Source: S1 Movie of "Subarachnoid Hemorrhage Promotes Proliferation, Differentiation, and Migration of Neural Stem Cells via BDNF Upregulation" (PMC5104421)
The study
The authors use a rat model of subarachnoid hemorrhage (blood injected into the cisterna magna) and ask how neural stem cells of the subventricular zone respond. They also culture fetal rat neural stem cells as neurospheres and expose them to cerebrospinal fluid (CSF) from these rats or to recombinant BDNF, a neurotrophic factor.

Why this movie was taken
It is the untreated control, without added CSF or BDNF, for the time-lapse test of cell migration around neurospheres. Companion movies show neurospheres given CSF collected 7 days after hemorrhage (S2) and BDNF (S3). The primary neurospheres were grown from the telencephalon of gestational day 15 Wistar rats. The caption does not name the condition; it comes from the main text. The single panel is a greyscale, apparently transmitted-light view, with no visible fluorescent marker. Frame interval, total duration and scale are not given in the available text, and no clock or scale bar is printed.

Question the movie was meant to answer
Without treatment, do cells move out of and around the neurospheres, and to what extent?

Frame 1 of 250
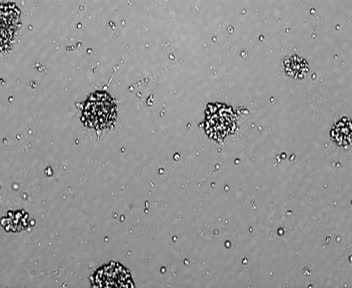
Each sphere is a clonal or aggregated colony of fetal rat telencephalic progenitors: neural stem cells and their more committed offspring, held together by cadherin contacts and self-made matrix. In other neurosphere cultures, growth factors such as EGF and FGF2 keep the cells cycling in a ball. Once a sphere settles on an adhesive surface, integrins engage, rim cells extend actin- and microtubule-based processes, and some cells crawl outward, often along those processes, while beginning to differentiate. This untreated control asks how much of that exit happens without hemorrhagic CSF or BDNF, which would act through TrkB.

The system is now at an early stage of attachment and outgrowth. Seven colonies of differing size, some cut off by the field edge, remain compact, with tightly packed, rounded cells and no surrounding carpet of migrants. The sphere left of centre is ahead: it sends fine processes outward from opposite sides, and small bodies sit along the longest, either migrating cells or swellings of the process. Its neighbour has only a few cells protruding at its margin. The many round, isolated bodies between spheres are probably unattached single cells, dying cells or fragments left from plating, so they cannot yet be counted as emigrants.

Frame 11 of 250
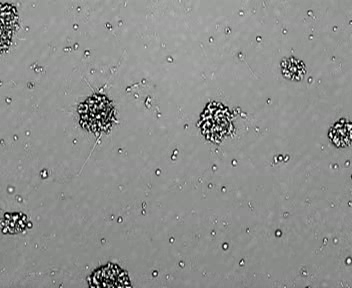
The most advanced sphere, left of centre, has already laid a long process on the substrate, and a cell may now be starting to leave along it. The straight process from its lower side, about as long as the sphere is wide, was probably present from the outset: its outer part is faintly visible then, it can be followed almost end to end one frame later, and its tip gains no ground in this interval. Such a process probably grew by microtubule extension behind an adhesive tip, with tension straightening it. From about frame 8 a small body sits at its base, slightly off the rim, perhaps the cell starting to leave. On the upper side a second straight process lengthens, but there is still no halo of migrants.

Between the two central spheres, one large, rounded cell becomes a touching pair at frame 6 and stays paired, most likely a completed division, so some cells still proliferate without added CSF or BDNF. Near the small upper sphere, an isolated cell now bears a long, fine process. At least some of the isolated bodies are therefore living cells, not merely debris.

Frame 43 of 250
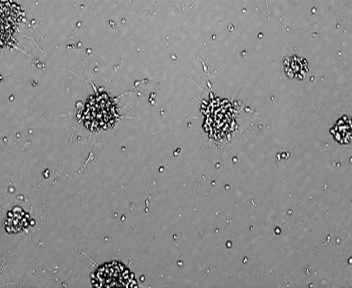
The neurospheres now release cells without added CSF or BDNF, one at a time. From the lower rim of the sphere left of centre, a spindle-shaped cell body slides outward along the long process by about half a sphere diameter and ends clear of the rim, with no trailing connection still visible. The long process thus serves as this cell's leading process. Its far end gains a new stretch early in the interval, turning sharply, so the tip explores while the body follows. In other migrating neurons, tension along the leading process, actomyosin and dynein move the cell body [PMC7490296]; that probably happens here.

The neighbouring sphere follows: a process emerges at its upper side, a spindle cell moves out along it, and a second lines up behind, suggesting chain migration or a shared track. The large spheres at the upper-left and bottom edges also extend new processes, while the smaller spheres stay compact, perhaps because they are less well attached or less viable. Exit remains sparse, with no halo of migrants.

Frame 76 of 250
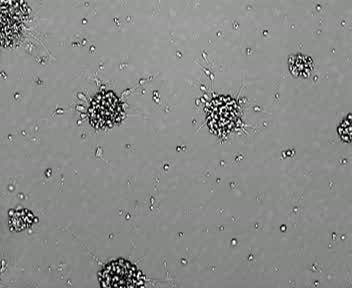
Exit from the two central neurospheres shifts from single pioneers to small local groups, still without added CSF or BDNF. On the left sphere, several plump cells bulge from the side facing away from its neighbour. One of them now sits well clear of the rim, after a long process had extended from that side; another had come off earlier but drifts back toward the rim. A further cell moves onto the existing track toward the neighbour. The neighbouring sphere likewise loosens a cluster at its upper shoulder, probably as weakening cell-cell adhesion gives way to integrin traction.

Above that sphere, the leading spindle cell advances only modestly, slipping back between gains. A follower most likely catches up with the second cell: a body at the rim, joined to it by a process, climbs the track in steps around frames 55–58 and settles against it as a close pair.

Migration is not continuous. The first emigrant below the left sphere lost its long leading process early in the interval, broadened and has barely moved since, as expected if it lost polarity and its adhesions spread. The small spheres remain compact.

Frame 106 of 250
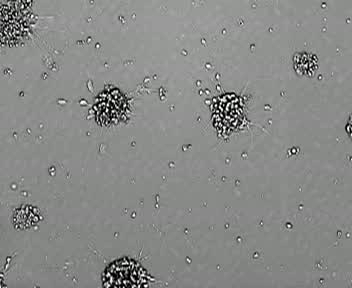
Exit from the central neurospheres continues without added CSF or BDNF, but it is halting and partly reversible. On the left sphere's outer side, the cell I described as well clear of the rim appears to draw back into the group there. Spindle cells then stretch out again, and one ends well clear with another behind it; whether the outermost is the same cell is unclear. Early adhesions are probably too weak, or polarity too unstable, to make departure final.

Above the neighbouring sphere, the close pair separates and another cell joins from the rim, forming a spaced chain of four. The leader moves in jumps of roughly a body length, one early and one just past mid-interval, then slips back slightly and stalls. This saltatory rhythm is typical of other migrating neurons [PMC7490296]. The second cell rounds late, but the leader's fine processes persist up to the end, so the pause need not mean lost polarity. Beside the chain, three cells of the loosened shoulder step off the rim.

On the track between spheres, cells flatten and branch rather than advance, suggesting that adhesion in several directions competes with forward polarity. The small spheres still release no clear migrants.

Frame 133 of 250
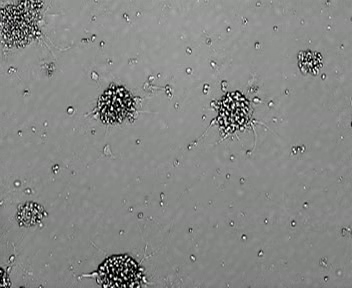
Without added CSF or BDNF, the neurospheres keep probing outward, but their emigrants gain little ground. Above the right central sphere, the chain's front cells hold position despite bearing leading processes, so a process alone does not ensure a step. A cell beside the chain extends a process toward the left sphere, moves a short way and is round by the end. This fits two-step migration, in which the leading process extends before the cell body follows [PMC7490296]. Two close pairs now sit near the rim: one by the chain's two rear cells closing up, the other by division or a neighbour joining.

On the left sphere's outer side, the inner cell rejoins the rim while the outer one turns aside, rounds up and stays isolated, perhaps losing adhesion or preparing to divide.

The right sphere also sends long processes from its lower margin; one straightens and reaches the paired bodies between the spheres, suggesting tension on an anchored tip. A cell emerges at its upper shoulder opposite the chain, and the bottom sphere grows a stout new process. The small spheres remain compact.

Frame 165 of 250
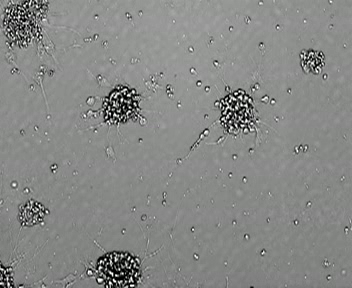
Without added CSF or BDNF, the right central sphere now sends a short chain of cells along the process that had reached the paired bodies. Two cell bodies leave the rim early and line up behind that pair, which itself stays put; then the file nearly stops. Late in the interval its front extends a fine process to a more distant body. The earlier process therefore probably served as a track, and the late extension fits a front cell rebuilding its leading process before the next step.

The older chain above that sphere shortens instead: its two rear cells draw in to the rim, where only one body stays distinct, while the front cells hold position. Beside it, the other close pair separates as its outer member moves away. On the left sphere's outer side, the isolated round cell moves back toward the rim and joins a small group, arguing against lasting detachment. A plump cell bulges from the opposite side but stays at the rim.

Exit broadens to the large edge spheres: cells spread beside the bottom sphere, and process-bearing cells appear below the upper-left one. The small spheres remain compact, so outgrowth is still patchy.

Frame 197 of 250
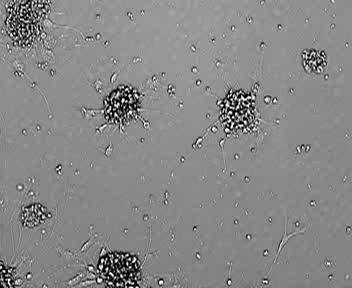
Without added CSF or BDNF, the cells can travel fast; what limits them near the central neurospheres is probably holding a direction. A slender cell enters from beyond the lower edge before mid-interval and runs into open space at more than twice the per-frame rate of the first emigrant, with a trailing process behind and a forked leading one ahead. Its parent colony is unseen. Migrating cortical interneurons extend and retract such branches to set a forward direction [PMC7642122].

Below the right central sphere, the file breaks up instead. Its rear cell rounds early and ends closer to the rim, while the front cell stretches, then ends pressed against the old pair of small bodies with no net advance. A neighbour at the rim swaps its sideways process for a long outward one, so direction is reset by rebuilding the leading process.

At the left sphere, a cell flattens along the upper rim around frame 191 and slips off as a thin spindle. The small lower-left sphere sends out one slender process, along which a small body, perhaps a cell, slides outward and then stops. Other fine processes around it may belong to the corner sphere. More spindle-shaped cells leave the bottom sphere's left side.

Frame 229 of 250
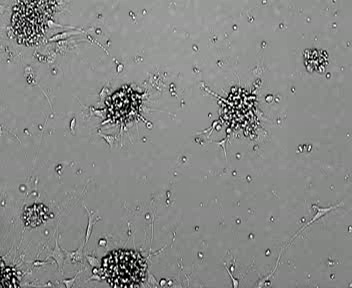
Without added CSF or BDNF, cells now break free more completely, yet detachment still does not ensure outward travel. On the left central sphere's outer side, a spindle cell stretches away from the rim, loses visible contact, rounds briefly, then re-elongates and heads along a course roughly at right angles to its exit. This is the clearest sign yet that polarity, not only adhesion, limits dispersal. The spindle that slipped off the upper rim moves a little farther out, until a beaded process from the upper-left sphere ends close to it. The long-stalled first emigrant below the left sphere extends toward the rim and creeps back, possibly pulled by renewed cell contacts.

The right central sphere's file also collapses: its front cell stretches mid-interval, then withdraws to the rim, leaving the old pair of small bodies where it had always been. A stout, beaded process grows from the sphere's upper shoulder.

The fast cell at the lower right keeps one branch of its fork, advances along it and forks again, supporting branch selection. Outgrowth is strongest beside the bottom sphere, where flattened, branching cells link into a loose network toward the corner sphere; some may be differentiating. The small spheres remain compact.

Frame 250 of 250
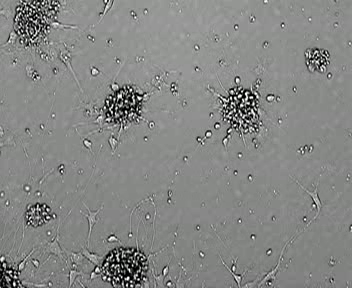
Without added CSF or BDNF, cells do leave the neurospheres, but dispersal stays sparse and patchy, with repeated changes of direction. The right central sphere shows one exit in full: a process grows from its top, the cell body gathers at the base, then jumps clear along it near frame 241, only to slip partly back. Beside it, plump cells line up again, so the file's collapse was reversible.

From the upper-left sphere, a spindle cell travels steadily away until it reaches the upper edge. The outer part of its sphere's beaded process disappears late, after the cell near its tip had turned back toward the left sphere, so any contact was transient; that cell heads outward again late. Another cell below the upper-left sphere extends a long process nearly to the left central sphere's outer group, then its body stops.

The left sphere's other detached spindle cell pauses, then advances late beside the first emigrant. At the lower right, the fast cell pivots instead of advancing: it replaces its outward branch with a new fork roughly at right angles, keeping its trailing process, probably through renewed branch selection. Long processes above the bottom sphere arch together, perhaps by mutual adhesion. The small spheres add no clear migrants, and no sphere gains a continuous halo.

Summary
Neurospheres probably release cells when integrin-based traction by rim cells overcomes cell-cell adhesion. A cell typically extends a long leading process, then its body follows, often in jumps; actomyosin- and dynein-driven movement of the nucleus is known from other migrating neurons [PMC7490296], not shown here. At frame 1 the colonies are compact, with a few fine processes. By frame 43 spindle-shaped cells leave the two central spheres singly. Between frames 76 and 133, small groups and a short chain form, but cells round up, stall and sometimes rejoin the rim. From frame 165 exit broadens to the large edge spheres. By frame 197 a fast, forked cell has entered from below; by frame 250 it lies much farther into open space, trailing a very long process, after turning. By then, flattened, branching cells form a loose network between the bottom and lower-left corner spheres. Of the two small spheres that stay in view, the upper one sheds nothing, and the lower one sends out a single slender process carrying a small body, possibly a cell, that soon stops (frames 165–197). Real times are unknown because the frame interval is not given.

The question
Partly answered. Without added CSF or BDNF, cells do move out of and around neurospheres: frame 43 shows the first clear emigrants, and frames 197 and 250 show broader outgrowth. Its extent is modest around the central spheres, larger beside the bottom sphere and almost absent around the small ones; no visible sphere gains a continuous halo. Real distances and speeds cannot be given without scale or frame interval. Several colonies are cut off, the field drifts, and some cells enter from unseen sources. The movie sets a nonzero baseline. In the single fields of S2 and S3, cells and processes end up covering more of the ground around each sphere than around the two central spheres here, which fits an effect of hemorrhagic CSF and BDNF. With one or two central spheres per field, different debris and unknown scale, that does not establish it; replicate, matched measurements are needed.

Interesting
1. Large spheres shed cells while small ones stay compact, apart from one slender process (frames 1–250). Size may reflect viability, attachment or the share of motile progeny. The pattern is clear, but few spheres were seen. Test: plate size-sorted spheres on laminin, with viability dyes and integrin staining.

2. Emigrants stall, turn or return (frames 76–250), so unstable polarity may limit dispersal as much as release does. Confidence is moderate, because identities are sometimes lost. Test: label nuclei sparsely, track persistence, and compare uniform with graded BDNF, with and without TrkB blockade.

3. The fast cell repeatedly forks and turns while keeping its trailing process (frames 197–250), and branching cells concentrate between two large colonies. This could mean branch-based steering and attraction or shared matrix between colonies. Confidence is moderate for steering, low for attraction. Test: image microtubules and actin, stain for DCX, GFAP and Olig2, and compare paired with isolated spheres.

